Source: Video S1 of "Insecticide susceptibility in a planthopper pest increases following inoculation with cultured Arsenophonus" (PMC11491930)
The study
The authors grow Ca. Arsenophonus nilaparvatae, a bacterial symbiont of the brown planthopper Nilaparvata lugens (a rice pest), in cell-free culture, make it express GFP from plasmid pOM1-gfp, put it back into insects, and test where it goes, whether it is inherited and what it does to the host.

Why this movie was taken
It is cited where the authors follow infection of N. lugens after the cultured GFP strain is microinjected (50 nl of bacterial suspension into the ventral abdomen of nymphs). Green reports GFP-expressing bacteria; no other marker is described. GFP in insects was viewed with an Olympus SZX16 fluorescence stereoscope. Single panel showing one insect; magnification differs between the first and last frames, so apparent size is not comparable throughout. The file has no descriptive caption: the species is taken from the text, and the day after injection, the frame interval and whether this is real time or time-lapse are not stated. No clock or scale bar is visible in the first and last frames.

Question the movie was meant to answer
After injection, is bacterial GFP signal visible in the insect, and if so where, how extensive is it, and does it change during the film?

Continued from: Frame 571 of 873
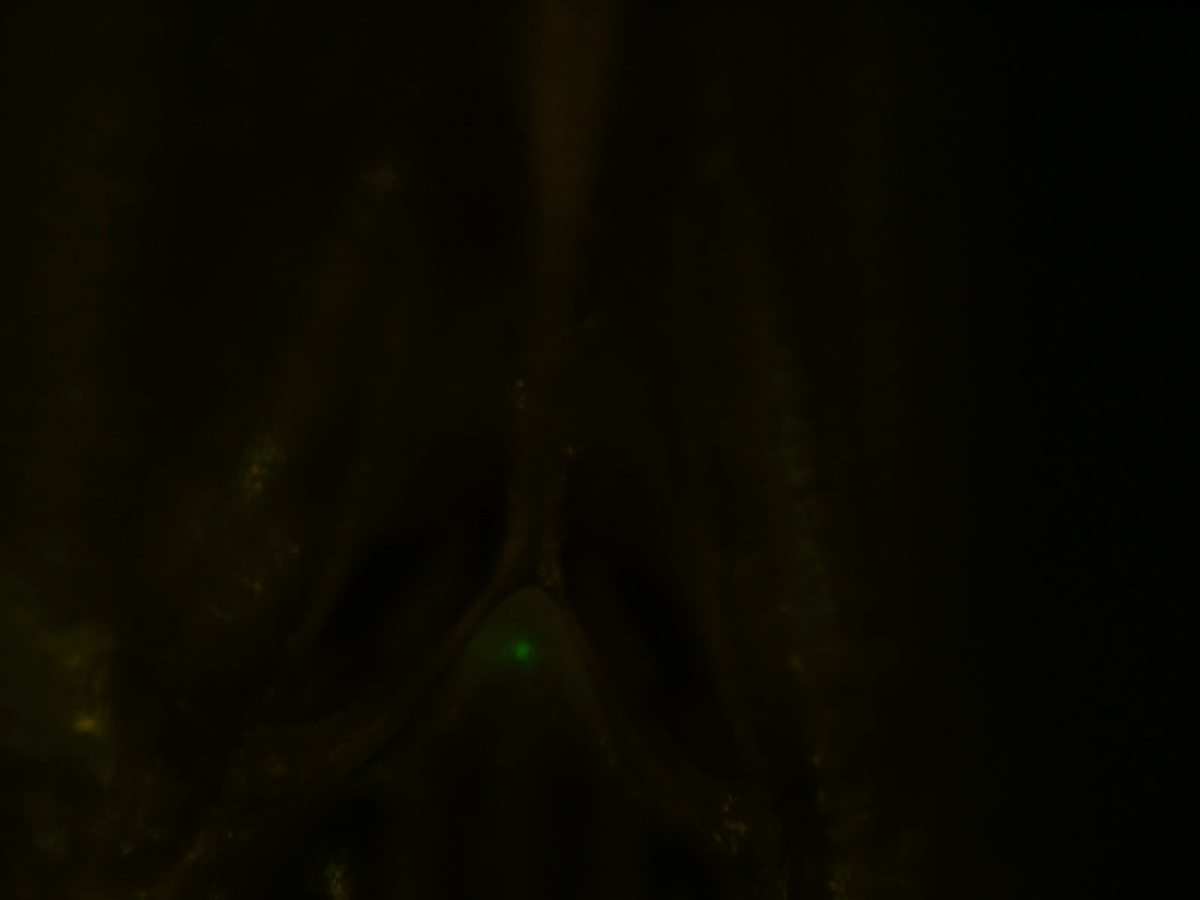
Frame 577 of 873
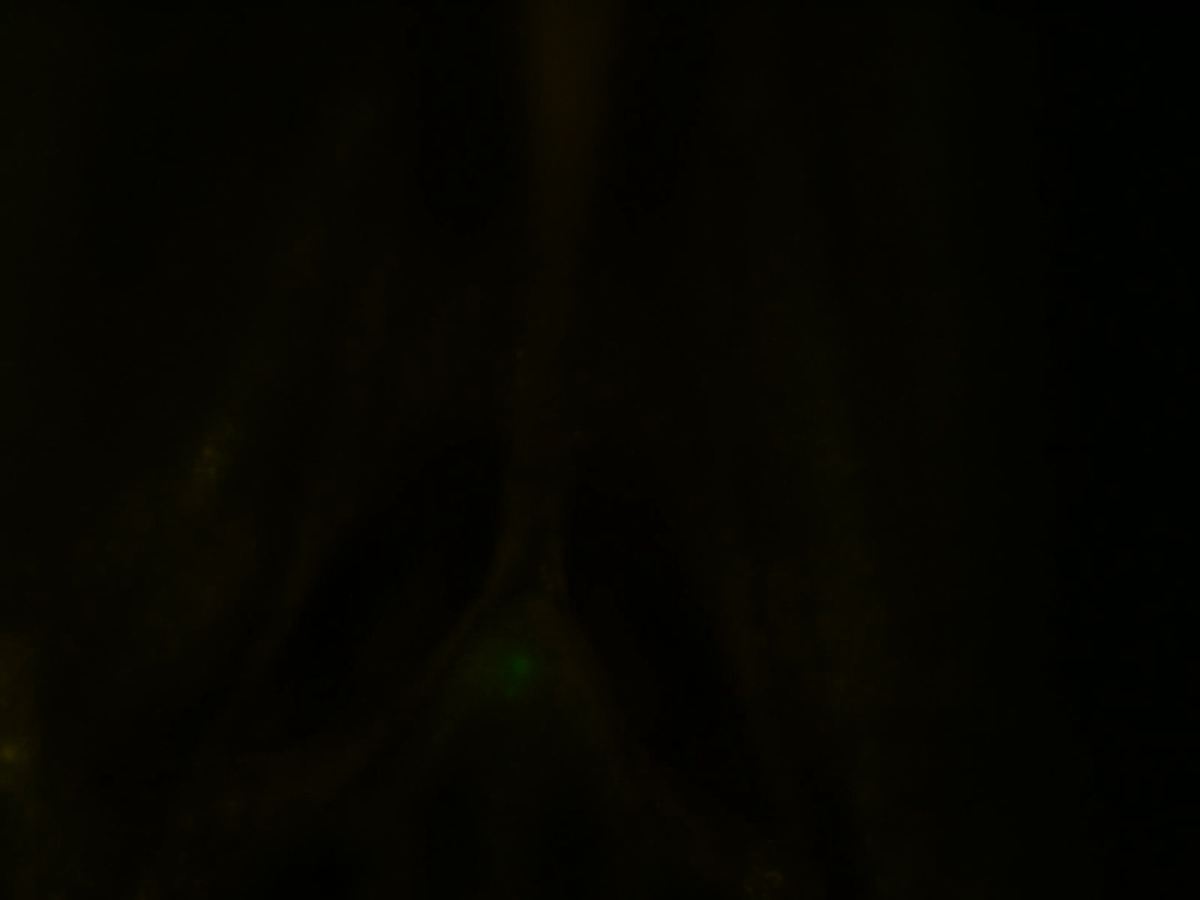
The labelled bacteria show no detectable spread, growth or loss: their GFP-like signal stays just inside the scutellar tip, and its distance from the tip grows only about as much as the scutellum itself. The point smears within one exposure into a streak along the body axis, much longer than any swing of the beat, while wing edges and cuticle glints streak and darken too. It ends as a fainter patch with a second weak lobe toward the head. Bacteria could not disperse through tissue that abruptly, and cuticle without GFP would not dim with them, so the view shifted during the exposure as magnification rose.

Most of the patch's unevenness is therefore a double image of one source, not two bacterial groups. The weak glow toward one side, seen before the jump, is still faintly present and may hold sparser bacteria or more strongly scattering tissue. The thorax and wing bases are now too dim to score for sparse infection.

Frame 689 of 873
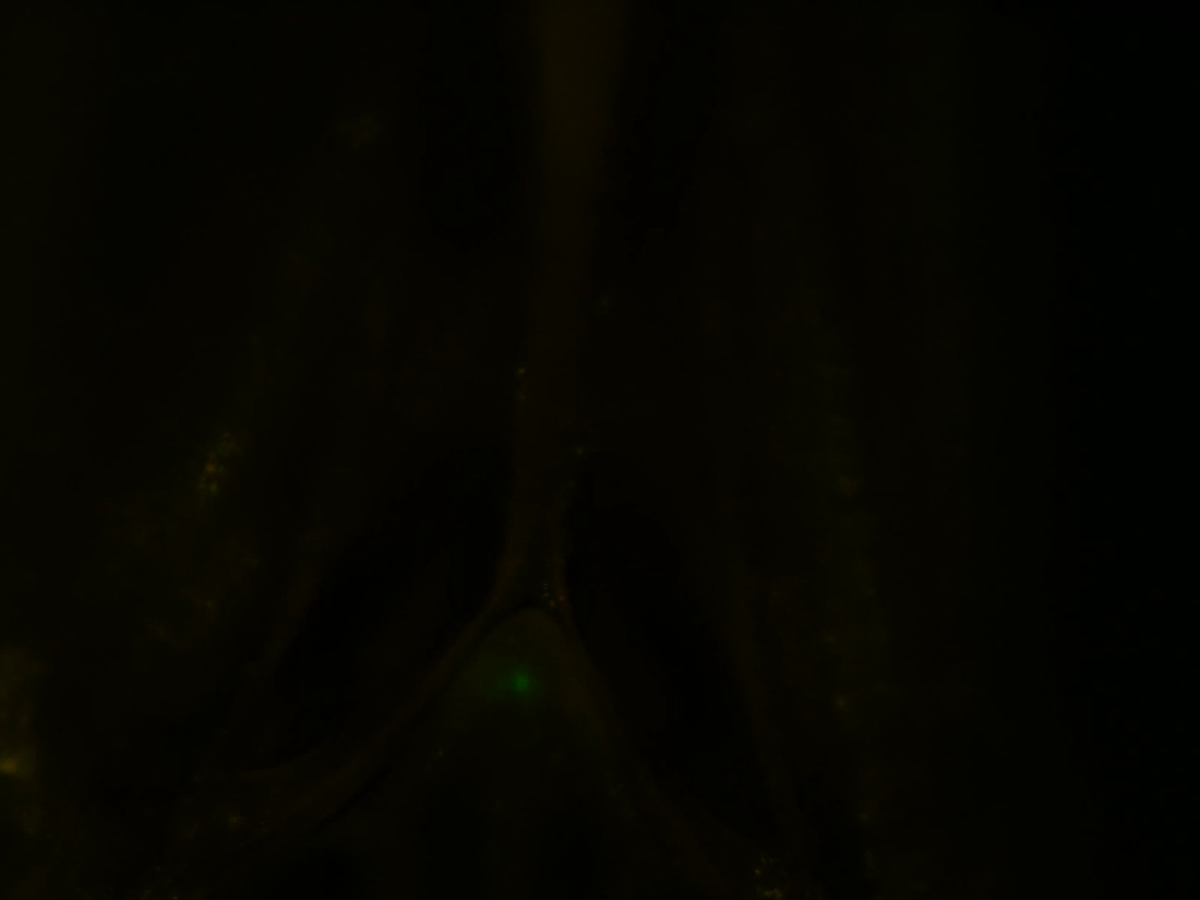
The tissue carrying the labelled bacteria beats steadily through this long view: the GFP-like focus swings along the body axis about every 11 frames, through about a fifth of its width. The scutellar border and points on the wings barely share the rhythm. The uneven patch left at frame 577 soon becomes one compact focus again, so the bacteria did not disperse and regroup. Over the rest of the interval the focus keeps its mean place and, within flicker, its brightness, so there is no detectable spread, growth or loss.

The weaker glow still reaches further to one side while the border is sharp, so blur alone does not explain it; a sparser bacterial fringe or uneven scattering from tissue or cuticle beside a dense deposit could. It still ends within the scutellar border, supporting a source in or beneath the scutellum.

The fixed points on the wings differ in emission from the focus and are probably cuticular granules or bristles, giving no support to infected wing veins. The beat argues against fluorescent cuticle as the source, but not against natural fluorescence of an internal tissue.

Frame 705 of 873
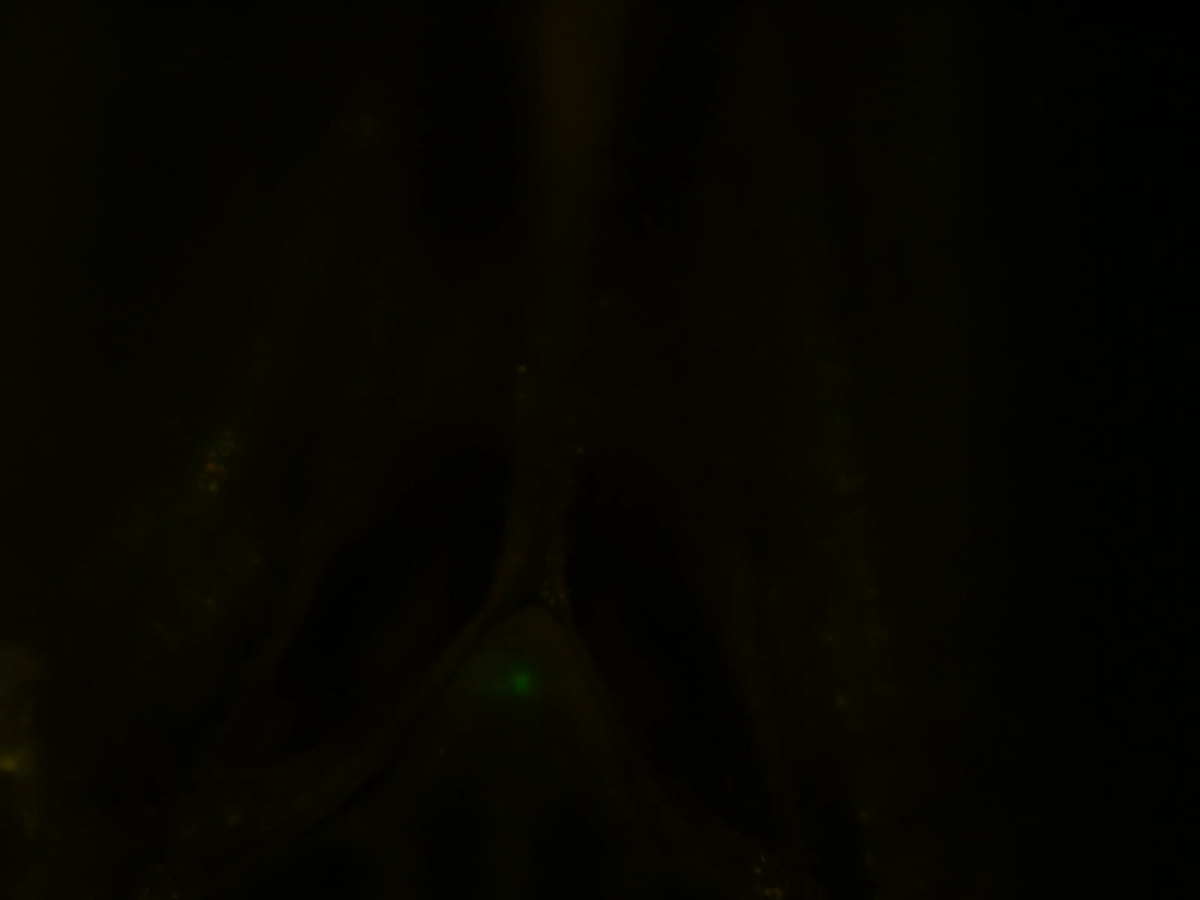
The labelled bacteria are carried through about one more beat in this short interval: their GFP-like focus moves toward the head, then swings back toward the scutellar tip and begins to return. The swing covers about a fifth of its width, while the scutellar border stays almost still. The few separate exposures here could not establish a rhythm alone, but the movement matches the steady beat of the preceding frames. The rhythm also shows that the insect is alive, even though its body stays still.

In insects that have one, a pulsating organ beneath the scutellum draws hemolymph out of the wings, and bacteria attached to it would move like this. The dorsal vessel or other tissue pulsed by it would fit too, so the motion does not identify the tissue. The weaker glow to one side persists at steady magnification, so it is a stable feature rather than noise, from either a sparse bacterial fringe or uneven scattering. There is no spread, growth or loss.

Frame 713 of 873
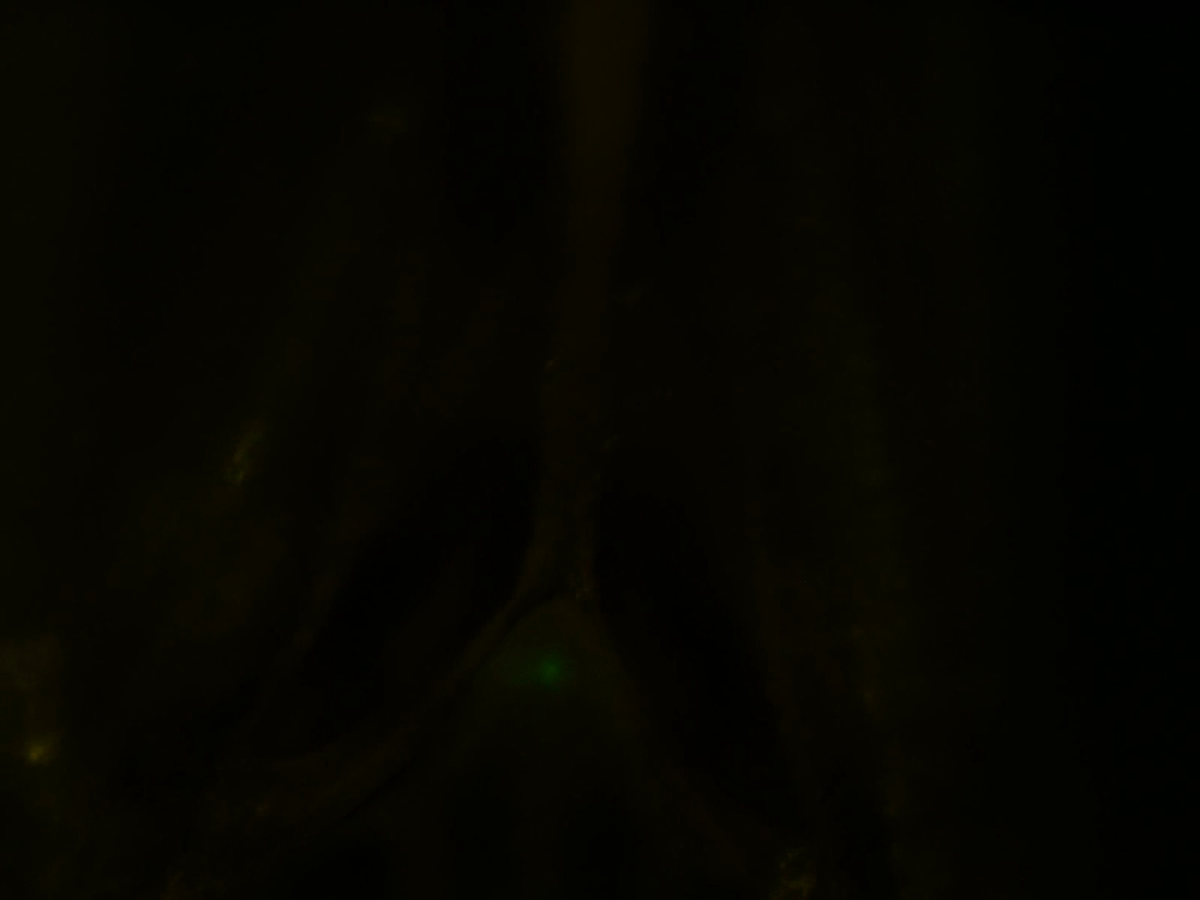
The labelled bacteria show no sign of splitting, spreading or loss. The GFP-like focus briefly smears into two lobes, then returns as one slightly softer point just inside the scutellar tip. The scutellar border, wing edges and wing-base glints all make nearly the same small sideways jump, and the two lobes lie along that direction, so this is motion blur and not a cluster dividing or bacteria being released into hemolymph.

Because wings and thorax shift together without changing their arrangement, the planthopper or its support was probably nudged as a whole. This differs from the beat, which moves the focus along the body axis while the cuticle stays put. Nothing here indicates walking or wing-beating. The focus and its weaker one-sided glow return to nearly the same place against the scutellar border, as expected of bacteria held by internal tissue. The jump does not separate that from a hemolymph pocket, which would be carried along too, and it hides the beat for a moment.

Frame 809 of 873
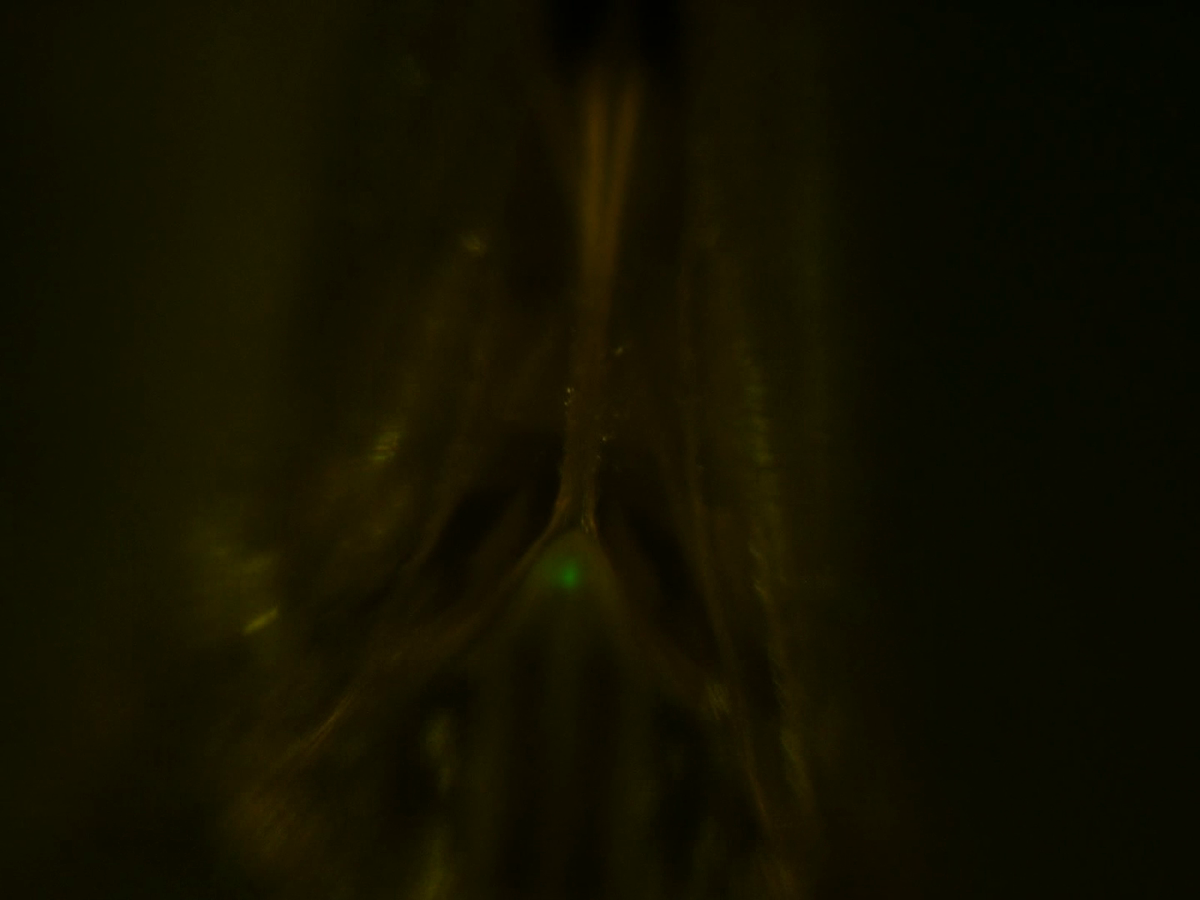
The labelled bacteria stay attached to a beating tissue. For most of the interval their GFP-like focus swings along the body axis about every 12 frames, through about a sixth of its width, while the scutellar border and wing points do not follow; only slower drifts are shared. Its mean place just inside the scutellar tip does not change, so there is no detectable spread, growth or loss. It then blurs and returns brighter as magnification drops, while the surrounding cuticle brightens as well. Bacteria making more GFP would not brighten unlabelled cuticle, and this recovery supports the frame 509 reading that the earlier dimming was optical, not bleaching or bacterial death.

The brighter view restores a check that had been lost. The joined inner forewing edges and veins behind the scutellum show only a brownish emission, and the dull patches on the thorax resemble the cuticle glints more than the focus. Dense infection extending from the tip into the wings or shallow thorax therefore still lacks support. A compact bacterial deposit in moving tissue under thin cuticle is the likeliest reading, with natural fluorescence of that tissue and hidden deeper infection unresolved.

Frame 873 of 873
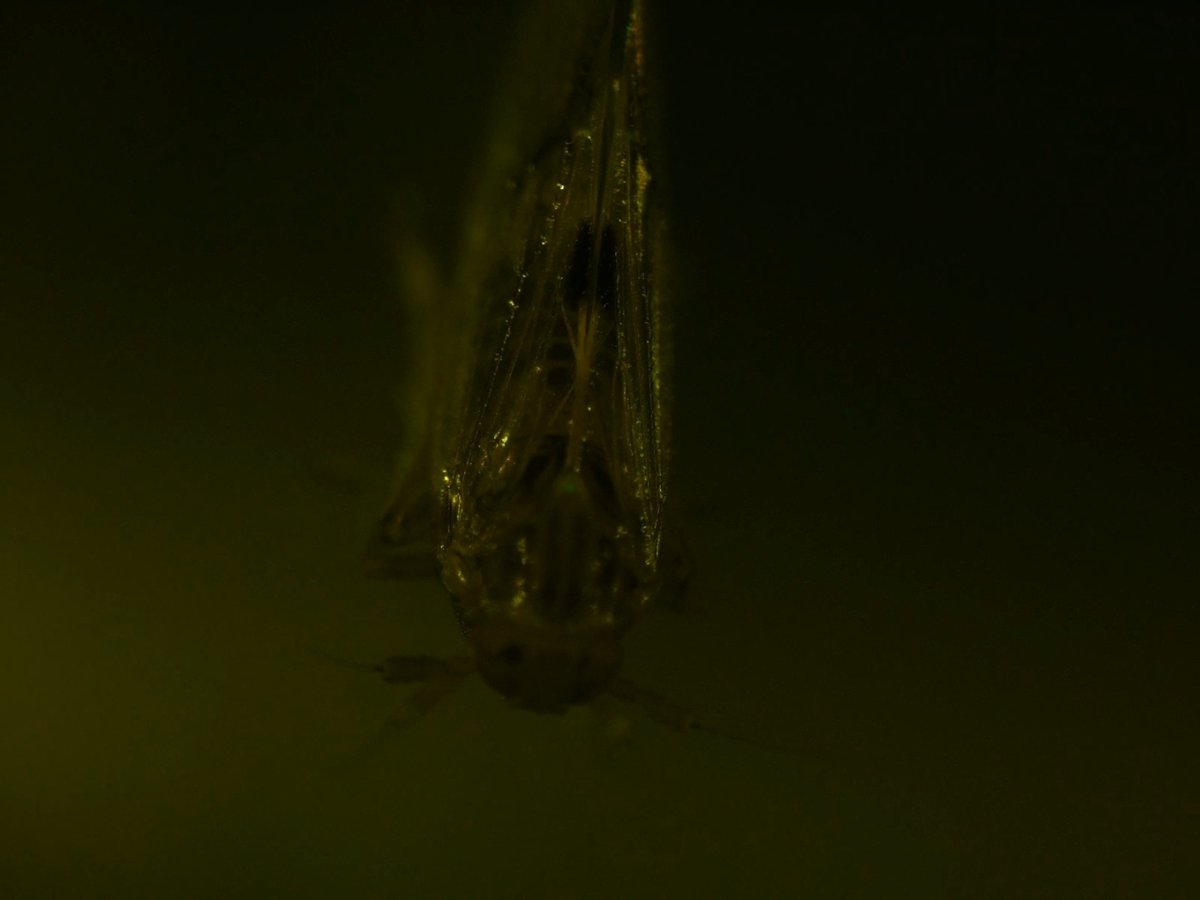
The labelled bacteria end the film as they began, with one detectable GFP-like focus at the scutellar tip and no visible spread. The focus stays compact through a first modest drop in magnification, then fades to a barely visible patch as the view widens abruptly and the wing surfaces sharpen. Bacteria could not die or disperse that fast, so the loss is optical. The patch is weaker than at the same magnification near frame 300, but the focal plane now favours the wings, so this does not show that GFP was lost.

That fading shows how easily infection could be missed: if a known focus nearly vanishes here, the dark head, antennae and wings exclude only brighter or larger deposits.

The whole insect turns by about two degrees against the view as it widens, but the antennae and folded wings keep their arrangement, so it was probably shifted with its support and not walking. Overall, the film fits a small, persistent bacterial deposit in or on a beating tissue beneath the scutellum of a living, quiet adult. It cannot exclude natural fluorescence of that tissue, show growth, or test infection of the fat body and ovaries, where inheritance would be decided.

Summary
Insects circulate hemolymph openly, so bacteria injected into the abdomen can be carried to the thorax, head and wings, and Arsenophonus may also enter host cells. This long-winged adult shows one GFP-like focus, just inside the scutellar tip, from frame 1 to frame 873. If it was injected as a nymph, any bacteria there have lasted through at least one moult.

The focus keeps its mean place but is not still. In every long steady stretch (35–147, 163–219, 235–297, 391–497, 513–571, 591–705, 717–789) it swings along the body axis about every 10 to 12 frames, by up to about a fifth of its width, while wing and thorax points and the scutellar border barely move in step. It usually brightens as it moves toward the head. A tissue beneath the scutellum is therefore beating, and the source moves with it, in a living insect that otherwise holds its pose. Larger swelling, splitting or fading (163, 383, 577, 713, 873) coincides with magnification, focus or position changes shared by the cuticle. A weaker glow reaches toward one side and does not fill the tip (383, 493, 571, 689–705). The likeliest reading is a small bacterial deposit in or on this moving tissue, or in a hemolymph pocket squeezed by it.

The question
The movie answers this partly. A GFP-like signal is visible in one place, just inside the scutellar tip, clearest in frames 1, 379 and 493–571. It is very limited in extent, with no second distinct focus on the head, antennae, thorax or exposed wings (219, 339, 809). The infection shows no growth, spread or loss: when magnification returns to the same level, as at frames 35–147 and 339, the focus is about equally bright. The one repeated biological change is the beat that carries it.

Three limits remain. The beat makes fluorescent cuticle or a glint unlikely, but without an uninjected control an internal tissue could fluoresce naturally. The focus nearly vanishes at low magnification (163, 873), so weaker infection elsewhere would be missed. The ventral injection site, fat body and ovaries are not seen, and the unknown time scale prevents any growth estimate.

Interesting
1. The focus beats along the body axis beneath the scutellum. In grasshoppers, thoracic wing hearts drain the wings through scutellar branches (PMC10036482), so the bacteria may sit in or on such a pump, on the dorsal vessel, or beside either. I am confident of the motion but not of the organ. Sections with Arsenophonus-specific FISH and a muscle stain, alongside uninjected insects, would test this.

2. If the file plays in real time at ordinary video rates, which is not stated, the beat would be about two or three per second. That is in the range of the grasshopper dorsal vessel, measured at 2.1 per second (PMC10036482). This is a guess, and the slow exposures could hide a faster rhythm. High-speed imaging with the frame rate recorded, and tracer beads in the hemolymph, would test whether the focus follows the heart or a wing pump.

3. The weaker glow is lopsided and ends within the scutellar border. It could be a sparse bacterial fringe around a dense cluster, or uneven scattering from neighbouring tissue. The asymmetry recurs at good focus, but its cause is open. Confocal imaging of the dissected scutellum, in several insects, would separate these, and antibiotic-protection assays could show whether the bacteria are inside cells.

